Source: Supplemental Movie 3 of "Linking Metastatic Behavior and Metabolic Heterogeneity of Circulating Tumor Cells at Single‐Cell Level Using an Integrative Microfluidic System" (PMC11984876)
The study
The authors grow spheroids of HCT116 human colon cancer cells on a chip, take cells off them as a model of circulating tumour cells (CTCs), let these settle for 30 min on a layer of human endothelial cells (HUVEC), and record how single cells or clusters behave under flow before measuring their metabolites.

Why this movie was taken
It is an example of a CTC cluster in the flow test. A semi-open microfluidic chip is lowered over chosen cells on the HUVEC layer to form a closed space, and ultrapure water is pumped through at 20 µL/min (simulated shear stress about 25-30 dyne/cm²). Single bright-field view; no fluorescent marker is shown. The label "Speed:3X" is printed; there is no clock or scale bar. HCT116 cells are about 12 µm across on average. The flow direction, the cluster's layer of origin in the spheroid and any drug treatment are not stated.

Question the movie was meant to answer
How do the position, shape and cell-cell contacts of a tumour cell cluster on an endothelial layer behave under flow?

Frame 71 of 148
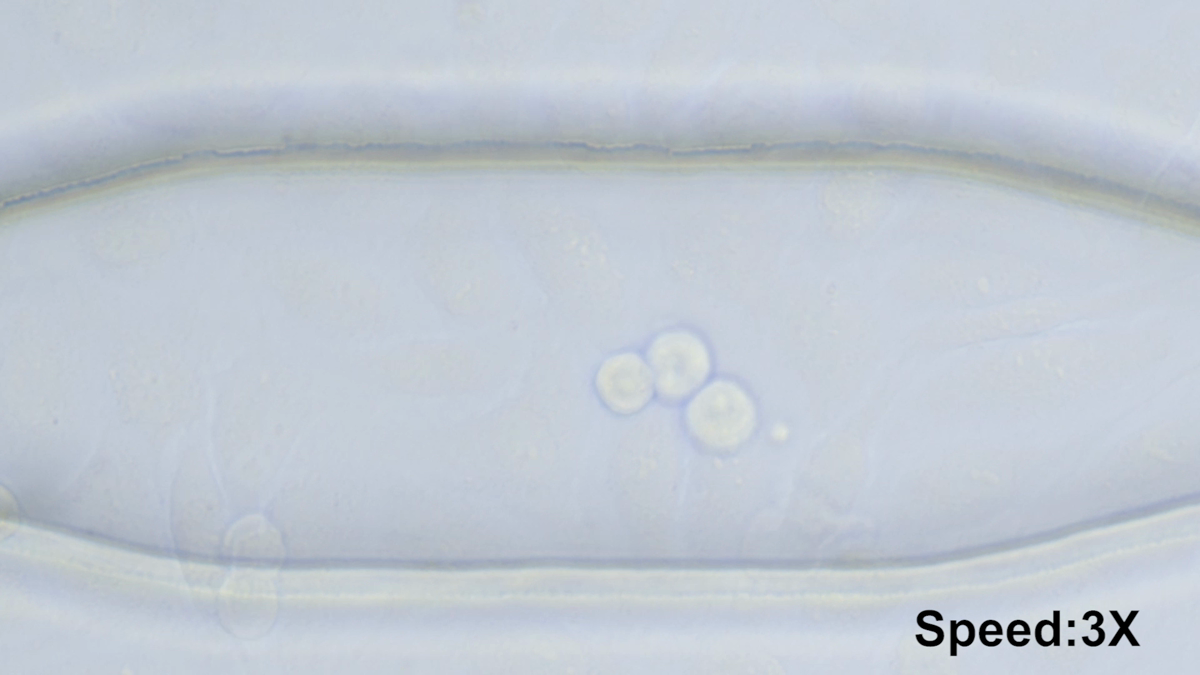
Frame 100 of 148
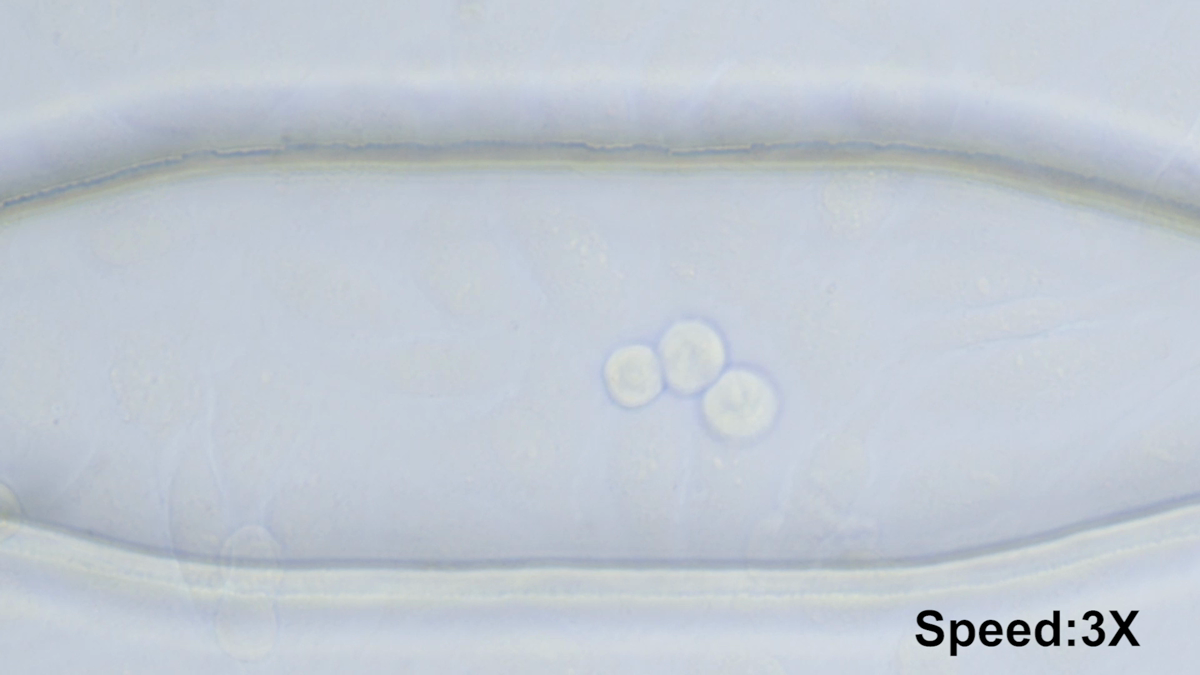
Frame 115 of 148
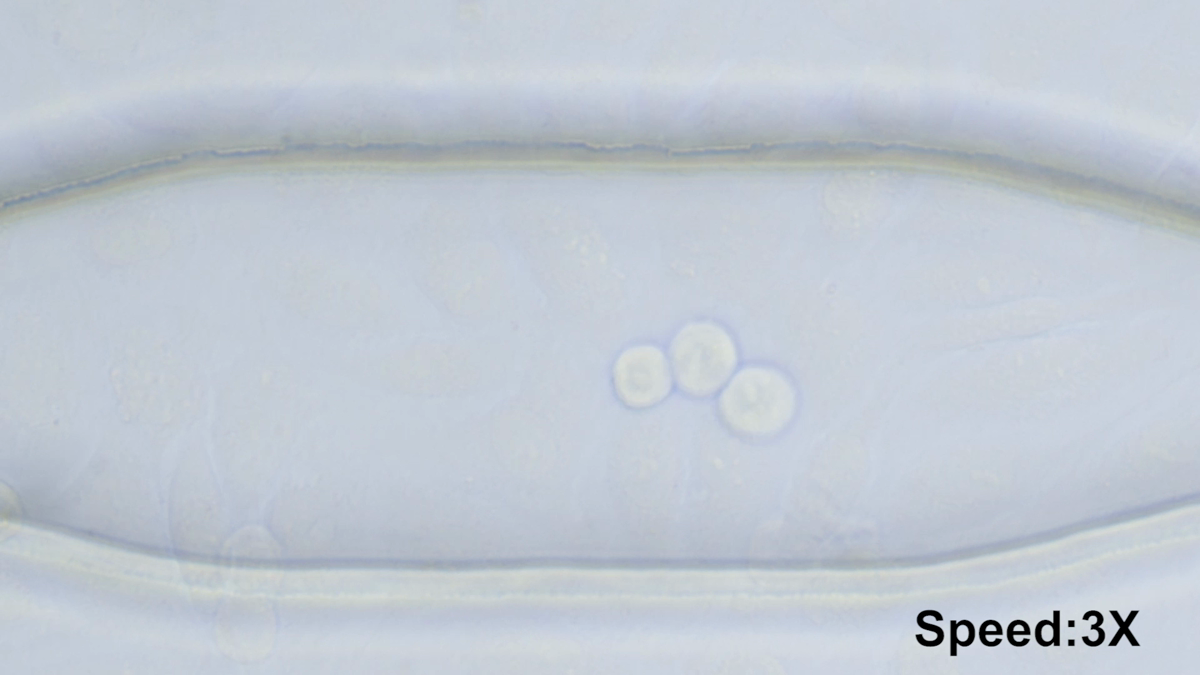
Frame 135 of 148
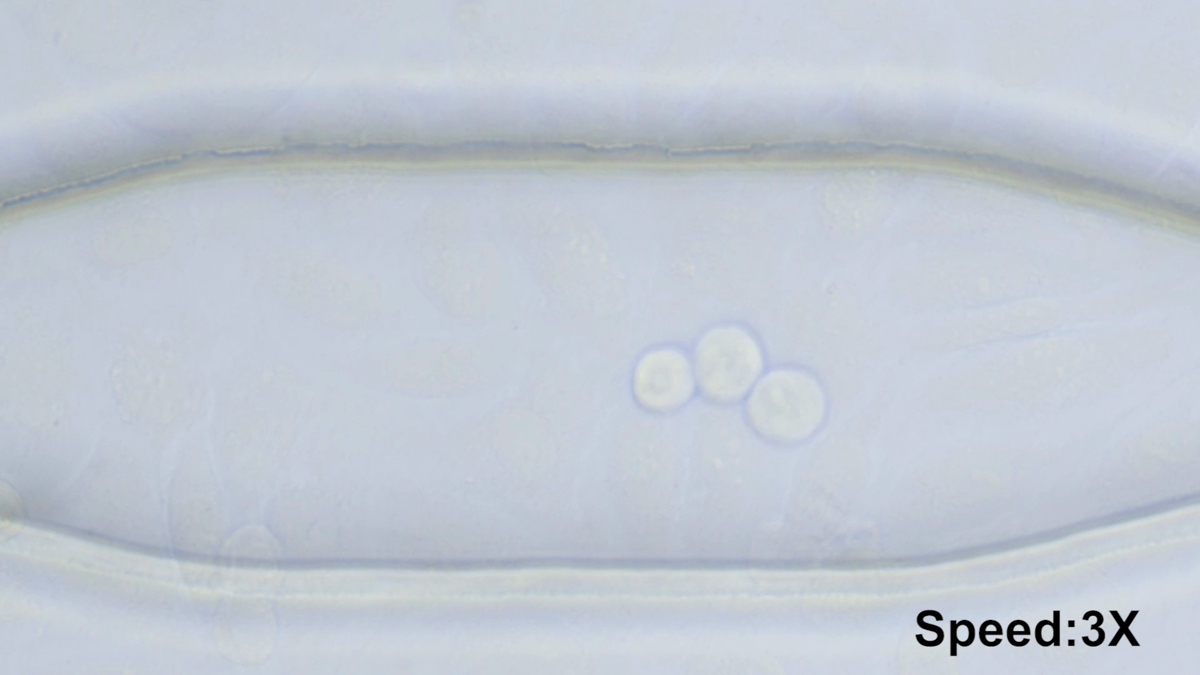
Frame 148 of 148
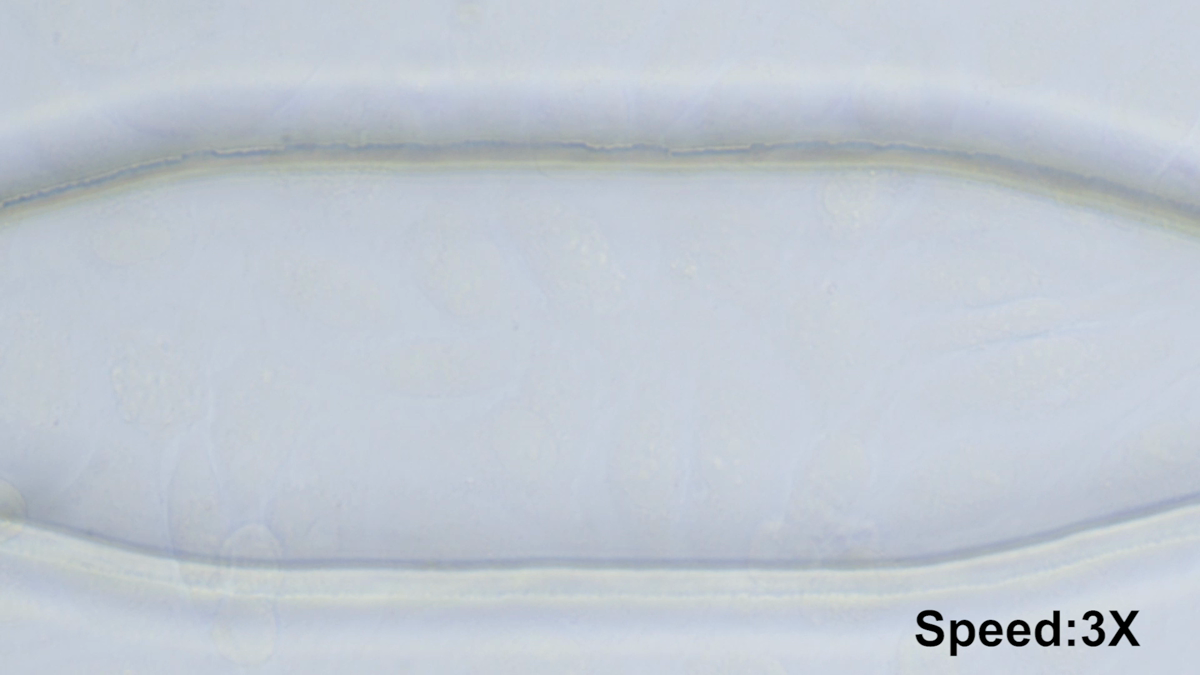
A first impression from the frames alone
The load-bearing anchor seems to pass from the upstream end of the chain to the downstream end just before release, turning an aligning chain into a buckling one. In the frames, the outer cell first leads the slip while the small cell lags, and the chain swings closer to the chamber axis (about 89-119). This is what a string held at its upstream end does in flow. Between 140 and 144 the pattern reverses: the small and middle cells lurch forward about twice as far as the outer cell, the small end swings the opposite way across the channel, and the chain folds at the middle-outer contact. A chain held at its downstream end is pushed from behind and is unstable. The inference is that the last bonds were under the outer cell, and that adhesion differs between cells of one cluster. If so, release depends on which member holds last and where it sits relative to flow, not only on total adhesion. Uneven drag during free tumbling is the main alternative.

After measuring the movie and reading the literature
Tumour cell trio reverses its swing before release
In one chain of three tumour cells sliding under flow, the rear cell dragged first and then, for about the last three seconds before the chain was swept away, the front cell dragged and the chain turned back; why is not tested.

Three HCT116 cells sit as a bent chain on endothelium, with flow to the right. The reader proposed that the holding point passes from the upstream to the downstream end just before release. The tests that would prove this, contact imaging, finer sampling and more clusters, cannot be run on these files. What follows is one reversal in one cluster.

The motion is real. Circle fits and a separate template match agree, and the background is still. From frame 91 to 132 the outer downstream cell leads and the small upstream cell lags, and the chain swings towards the flow line. After frame 119 the outer cell gains in 7 of 7 moving steps up to 135, then the small cell gains in 4 of 4 up to 144. The steps near the turn are within about 1 px; the last two are clear, together 24 px against 13 px. The chain turns back from 12 to 24 degrees and vanishes between 145 and 146.

Three details need correcting. The turn begins at 133-137, about 3-4 s before release. It is chiefly whole-chain rotation; the bend closes by about 6 degrees. And no cell is a fixed anchor: the slower outer cell still slides, and the fitted rotation centre lies outside the cluster in both phases.

Free tumbling fails as an account: about 5 um/s is within the paper's rolling speeds and over 3000 times below its flow speed. A sideways flow gradient cannot easily give both signs. Swelling in ultrapure water (radii up 11-17%) inflates the early spreading but is flat during the reversal.

Why the outer cell began to drag is untested. Its bonds may have outlasted the others, or it met a different patch of floor: its outline overlaps an endothelial border in about frames 132-144. Supporting cues are weak and mixed. The small-middle spacing lengthens then shortens, but the middle-outer spacing does not lengthen first; the small cell brightens as if lifting, but the middle cell does not.

There is no repeat. The only other cluster, the S4 doublet, loses its downstream cell while the upstream one stays, the opposite end. The single cell in S2 also speeds up before release, so that part is not special to clusters.

The paper calls this rolling-stopping-detachment, prints frames either side of the turn in Fig 3F(f) without comment, and already says for S4 that the more adhesive part may stay. What is left as new is the reversal itself, seen once.

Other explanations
1. Patchy floor: O's outline overlaps a HUVEC border (x 795-830, y 400-450) in about 132-144, as it slows; a debris particle sat beside it at about (787, 432) until frame 86. Against: the true contact patch is not visible. About 0.3; no adhesion difference between cells is needed. Not tested. 
2. Free tumbling with uneven drag: speed >3000-fold too low. <0.05 before frame 145; the exit itself, between 145 and 146, is unresolved. 
3. Sideways flow gradient: O is about 48 px (12 um) from the midline and S/M near it, so slower flow at O has the right sign for the late turn. Against: O was also off-axis while it led (91-132), and Fig 3D shows a near plateau there. About 0.1 as main cause. 
4. Three-dimensional tipping, S and M rising into faster flow: only S and O brightness supports it, and M does not follow. About 0.3 as a contributor. Not tested: no side view. 
5. Osmotic swelling in ultrapure water: explains part of the early spreading and may weaken bonds, but radii are flat in 140-144. About 0.05 for the reversal, higher for release. 
6. Tracking, drift or repeated frames: two trackers agree and drift is <=0.1 px. <0.02. 
These may act together and do not sum to one.

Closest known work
Nearest is PMC11984876 (opened): same movie, and the idea that members of a cluster differ in adhesion (S4). What is left as new is only the reversal of which cell lags, in this one cluster. PMC7808575 (opened): break-up of suspended MDA-MB-231 clusters rises with wall shear; no floor adhesion or turning. PMC5491521 (opened): bacteria held by several tethers that detach and re-attach in turn; same principle, no chain. PMC5974025 (opened): bacterial clumps adhering in laminar flow; clump growth, not release. PMC7013535 (listing only): catch-bond model of cells in shear. Ten searches listed no paper on load passing between members of an adherent tumour cluster; they cover titles and abstracts in open PMC only.

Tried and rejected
Stage drift and repeated frames: do not cause the reversal. Circle-fit error: checked by resampling and by template matching. Outer cell as fixed pivot, and upstream cell as fixed pivot in 91-132: rejected, fitted centres lie outside the cluster. Strong buckling: rejected, mostly rotation. Swelling as cause of the late step: rejected. Speed-up before release as a cluster feature: rejected; the single cell in S2 goes from 680 to 690 px in frames 92-94 and is gone by 96. Could not be run: contact imaging, finer sampling at 140-146, side view, more clusters.

